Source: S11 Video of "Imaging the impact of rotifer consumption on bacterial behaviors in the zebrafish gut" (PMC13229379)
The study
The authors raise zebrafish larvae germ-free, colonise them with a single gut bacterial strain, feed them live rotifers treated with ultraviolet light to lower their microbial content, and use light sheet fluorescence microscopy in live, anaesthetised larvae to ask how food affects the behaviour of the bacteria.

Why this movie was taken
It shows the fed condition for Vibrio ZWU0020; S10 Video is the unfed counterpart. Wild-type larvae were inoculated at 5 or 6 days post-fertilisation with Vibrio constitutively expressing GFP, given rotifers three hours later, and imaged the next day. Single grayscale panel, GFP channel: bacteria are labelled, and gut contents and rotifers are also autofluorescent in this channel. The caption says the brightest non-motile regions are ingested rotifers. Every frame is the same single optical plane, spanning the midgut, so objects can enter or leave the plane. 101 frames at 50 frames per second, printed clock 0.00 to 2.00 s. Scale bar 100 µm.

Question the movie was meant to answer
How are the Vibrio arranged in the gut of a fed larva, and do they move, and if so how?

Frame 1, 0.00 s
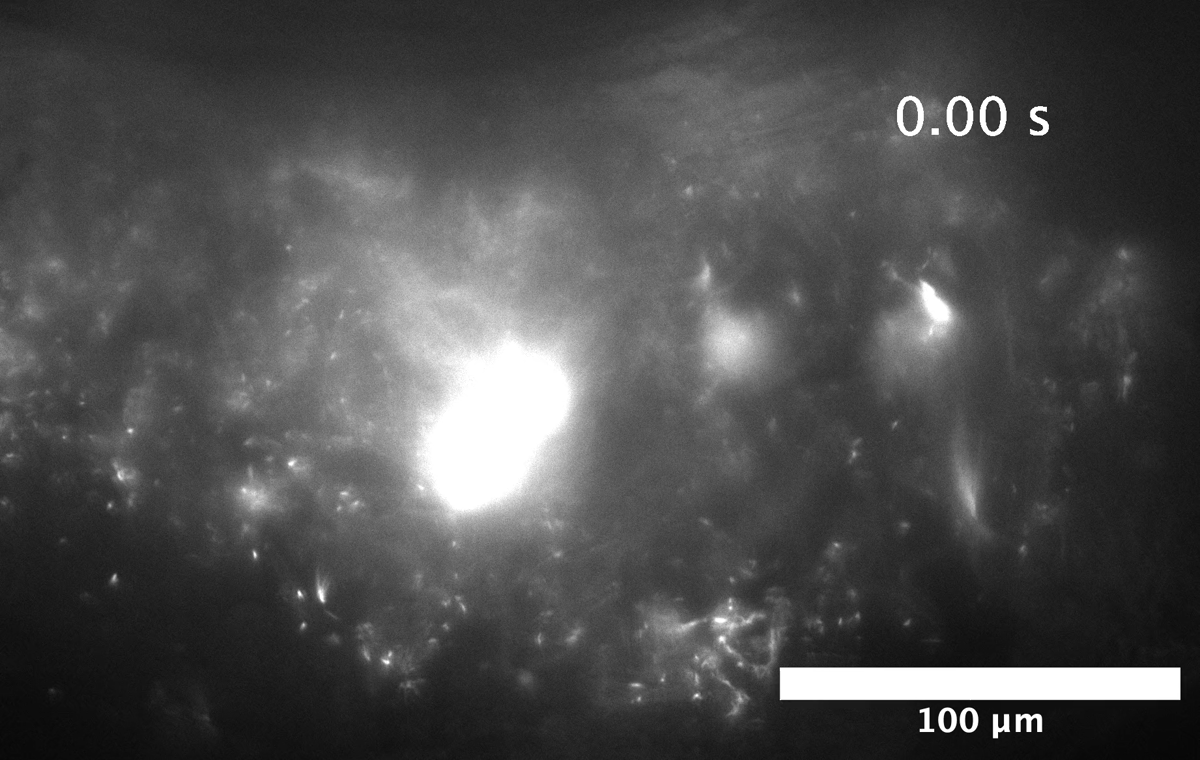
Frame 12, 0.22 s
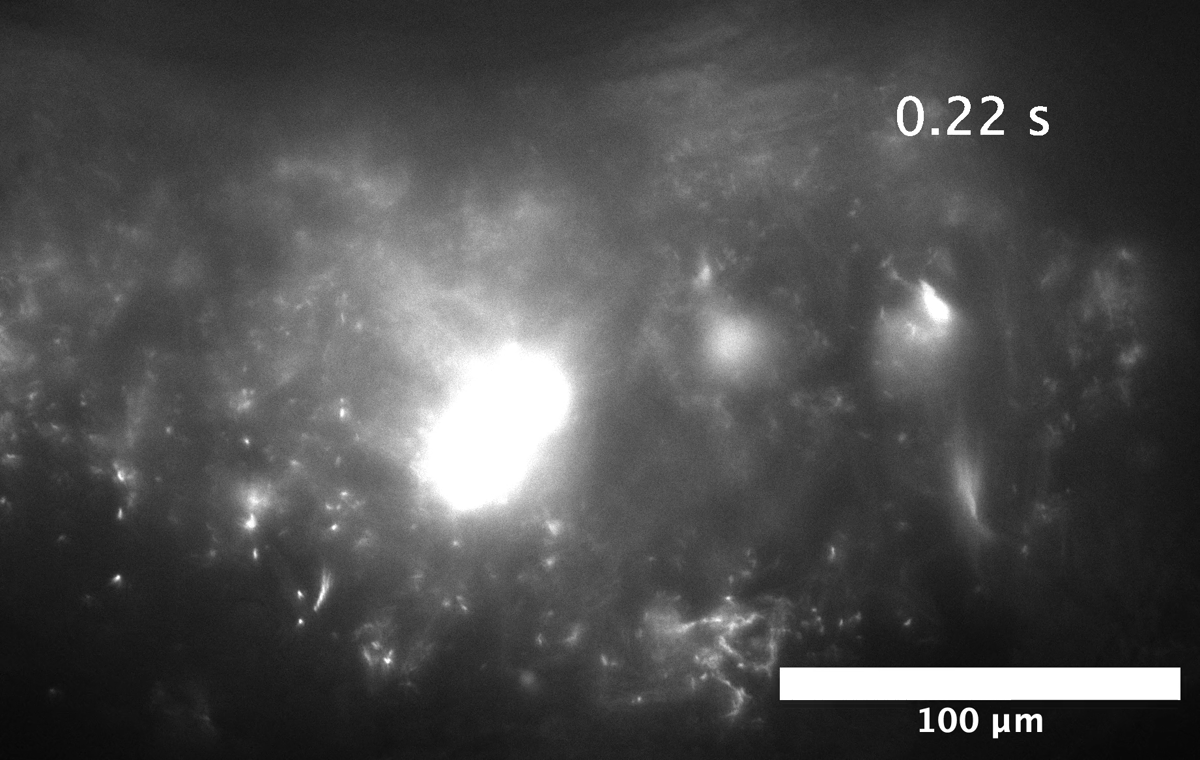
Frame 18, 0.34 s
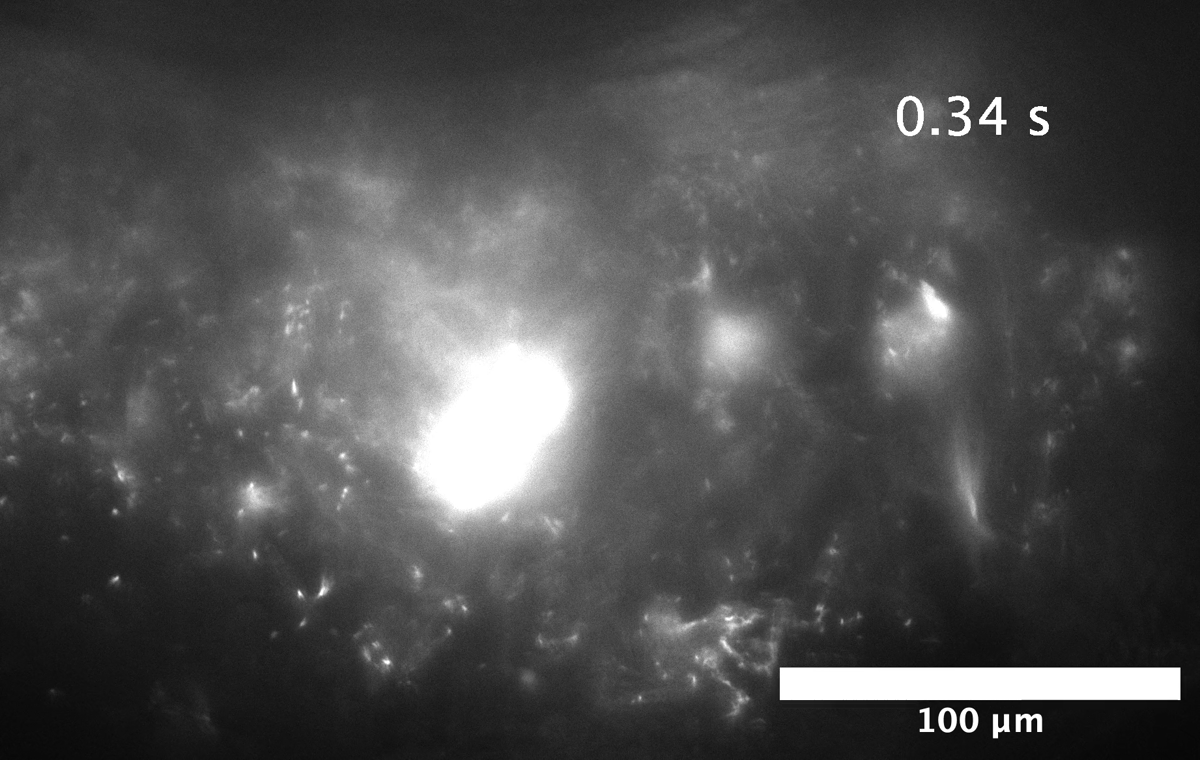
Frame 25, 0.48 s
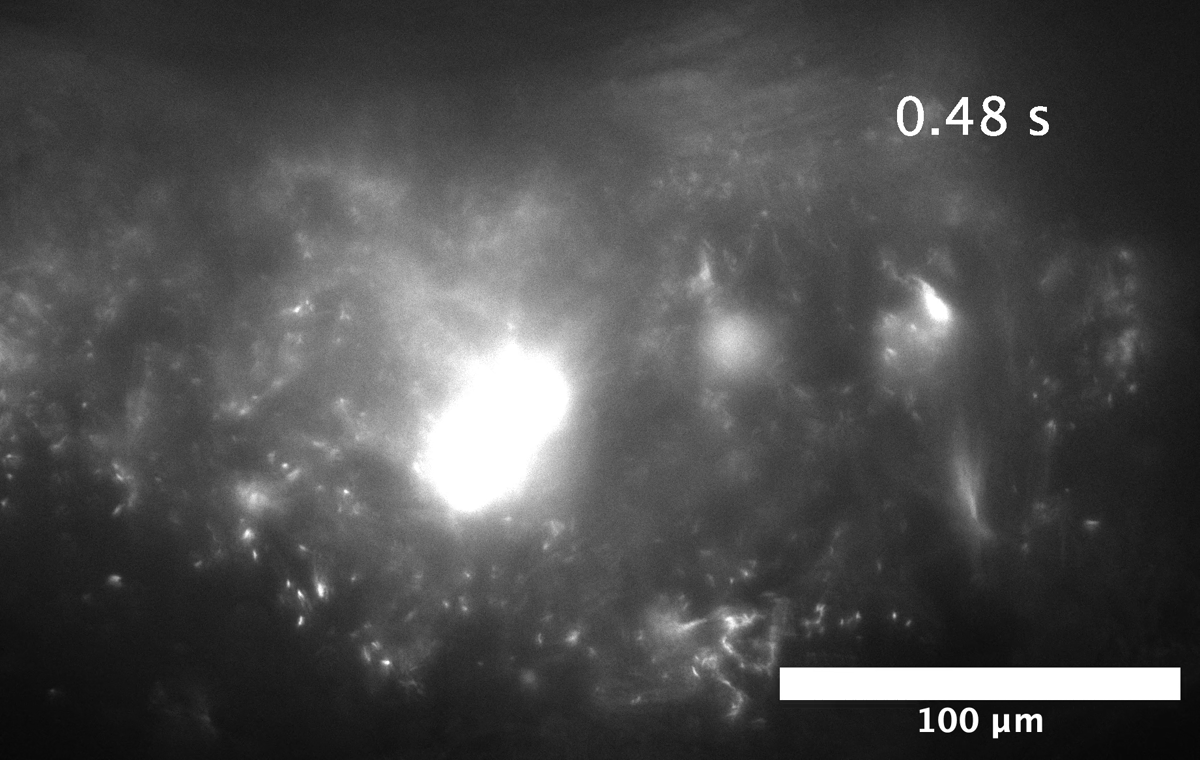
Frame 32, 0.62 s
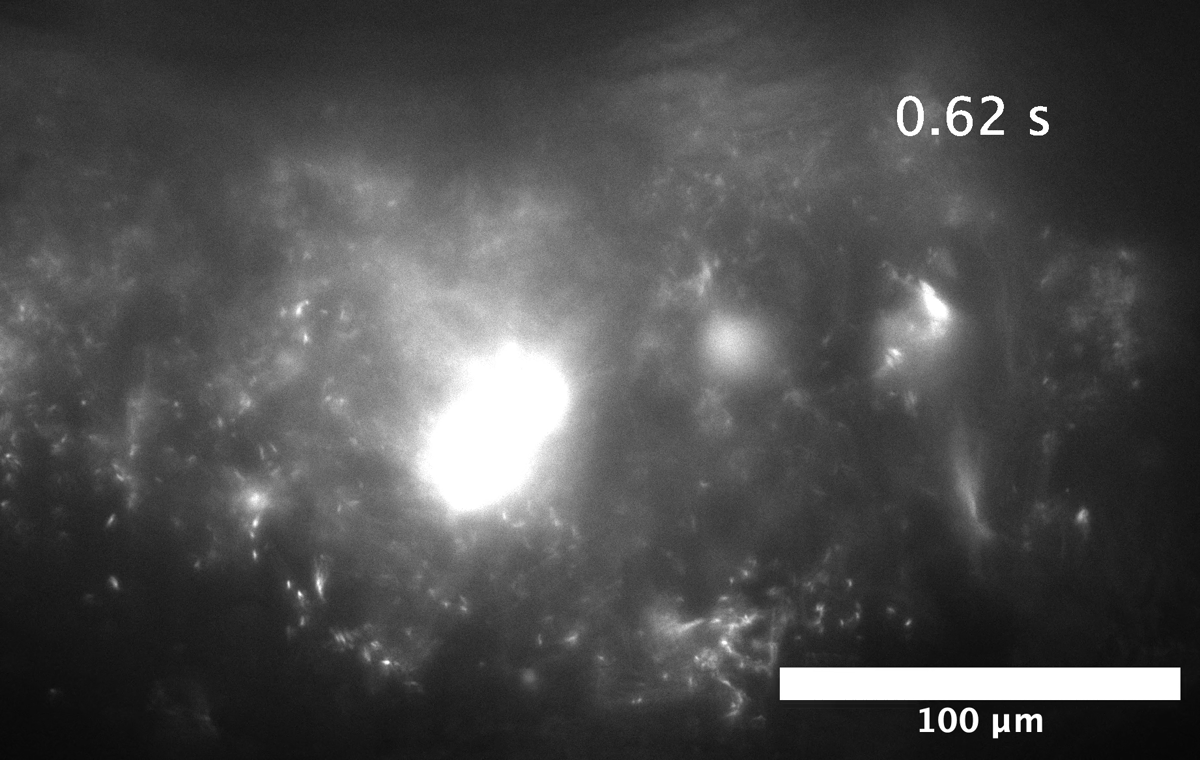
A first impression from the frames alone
An anchored, flexible body lengthens, bends, splays and ends star-shaped on one fixed base. The frames show a streak beside a persistent pair of specks. It is long and curved around 0.28, 0.40, 0.58, 0.92-0.96 and 1.12 s, compact around 0.48, 0.74 and 1.38 s, long again at 1.60-1.72 s, and star-shaped by 1.88-2.00 s. Its base stays within about 1-2 µm. At about 10 µm or more it is longer than a single Vibrio, and it exceeds the 2-3 µm blur expected in 20 ms at the swimming speeds seen here. Inference: a short cell chain or a tuft of several cells may be tethered at one point with motors still running, and the late splaying suggests several members rather than one filament. A ciliary tuft or a food fibre carrying cells is an alternative. A living, pivoting tether would be an intermediate between swimming and aggregated states.

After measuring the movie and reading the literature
One unusually long swinging body among swimming Vibrio
In one fed zebrafish larva, a single glowing body about five times longer than the bacterial specks around it swings around a wandering bright spot during the first 1.2 seconds; it may be one overlong Vibrio or a short chain of cells, but a glowing food or mucus strand is not excluded.

What cannot be tested comes first: no movie shows this object in red, none labels membrane or flagella, and there is no fast movie of a fed larva without bacteria. Its identity as Vibrio, its attachment and its being alive are therefore inferred.

What is seen is one object in one fish. Most bright specks near it are about 2.3 µm long. This one is a continuous narrow body, sometimes smoothly bowed, with traced lengths of 9-14 µm. It measures 10 µm or more in 19 of 101 frames, all between f12 and f59, and keeps nearly the same outline in f47-48, so it is not a smear or chance alignment. It supplied the top three hits in a search for thin moving objects over 7 µm.

The first reader was right that a long, flexible body lengthens and shortens near one place. Three details fail. It has no fixed base: in 19 of 23 long frames it extends at least 3 µm on both sides of its brightest spot, neither end is steadier, and the spot shifts about 2.6 µm while a neighbouring speck shifts about 0.4 µm. The late lengthening is slight. The final star is poor evidence for several tethered members, because a separate streak meets the spot just before it branches.

Light in a fixed window rises with length (r=0.88), as expected of a rod turning in and out of a thin sheet. But peak brightness hardly changes, so tilting is favoured, not shown.

The leading reading is one elongated Vibrio or short chain, about 45%. Against it, fed larvae without bacteria contain splayed, green-glowing strands, and the same fish has many red strands nearby, though faint in green. A strand nudged by swimmers gets about 30%.

No persistent counterpart appeared in 0 of 2 comparable movies, the unfed Vibrio and fed Enterobacter films. With one film per condition this says nothing about feeding.

The paper does not describe it, and its tracking drops short-displacement tracks. Motile V. cholerae filaments of about 10 µm are published, as are normal cells swinging on a pilus tether; the source cites antibiotic-induced filaments of this strain. What would remain new is one such cell swinging in place in a fed gut without current antibiotics. A two-colour fast movie and a count of cells over 6 µm in many fish would decide.

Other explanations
1. Autofluorescent strand or fibre, bare or carrying cells, about 30%. FOR: S2 and Supplemental Figure S1, both fed without added bacteria, show branching, splayed strands in green and red; S9, the same fish by file name, has many red strands in the matching region. AGAINST: in S9 they are faint in green while bacteria are bright. Display scales of S2, Fig S1 and S11 are not comparable.
2. Tuft or cluster of several cells, about 15%. FOR: fans at f1-6 and f59-62, stars, end branching, unchanged peak brightness. AGAINST: single smooth rod at f47-48; a separate streak precedes the last branching.
3. Unrelated swimmers crossing, or blur, about 5%. AGAINST: same outline in consecutive frames.
4. Purely optical shape, about 4%. FOR: static flickering fan at x 968, y 490. AGAINST: that one keeps its place and axis; this one swings, bows and drifts.
5. Ciliary tuft, about 1%: no regular beat at 50 frames/s; faster beating would be missed.

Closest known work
Nearest opened: PMC11708025: V. cholerae filaments about 10 µm long, about 15% of cells in bile medium within hours, motile (about 10 vs 35 µm/s), more reversals at mucin, possible filaments in patient stool. Same: close relative, length, slow travel. Differs: in vitro motility, not in a living gut. Left as new, if the object is Vibrio: one such cell moving in place in a fed larva with no antibiotic after the embryo wash.
PMC13229379 (opened) cites ref 25, ciprofloxacin-induced filaments of this strain in the larval gut; that paper was not found in my searches and not opened; it leaves only the antibiotic-free, swinging aspect.
PMC8282333 (opened): ordinary V. cholerae held by MSHA pili moves around an anchor in viscous medium; in vitro, normal cells.
PMC7112236 (opened by keyword): motility of this strain in zebrafish; no filamentous or tethered cell in passages returned.
PMC8816909 (not opened, abstract): bacterial filamentation in nematode intestine.
PMC6628660 (not opened, cited): V. cholerae filamentation and chitin attachment.

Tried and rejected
Focus or stage drift: steady neighbour. Repeated frames: none. Motion blur: too short at published speeds. Regular beating or rotation: no strong repeat. Helical zigzag at f27-31: 0.05-0.09 µm, below a pixel, dropped. Length-light r=0.92: partly circular, replaced by fixed-window r=0.88. Map of persistent long objects: dominated by static debris, replaced by a check. S2 lengths in a check used a wrong scale (bar is 200 µm), redone in a check. S9 green hits in a check: the eight largest are large bodies or debris edges; smaller ones not inspected, so rods elsewhere in S9 are not excluded. S6 was opened twice by mistake.

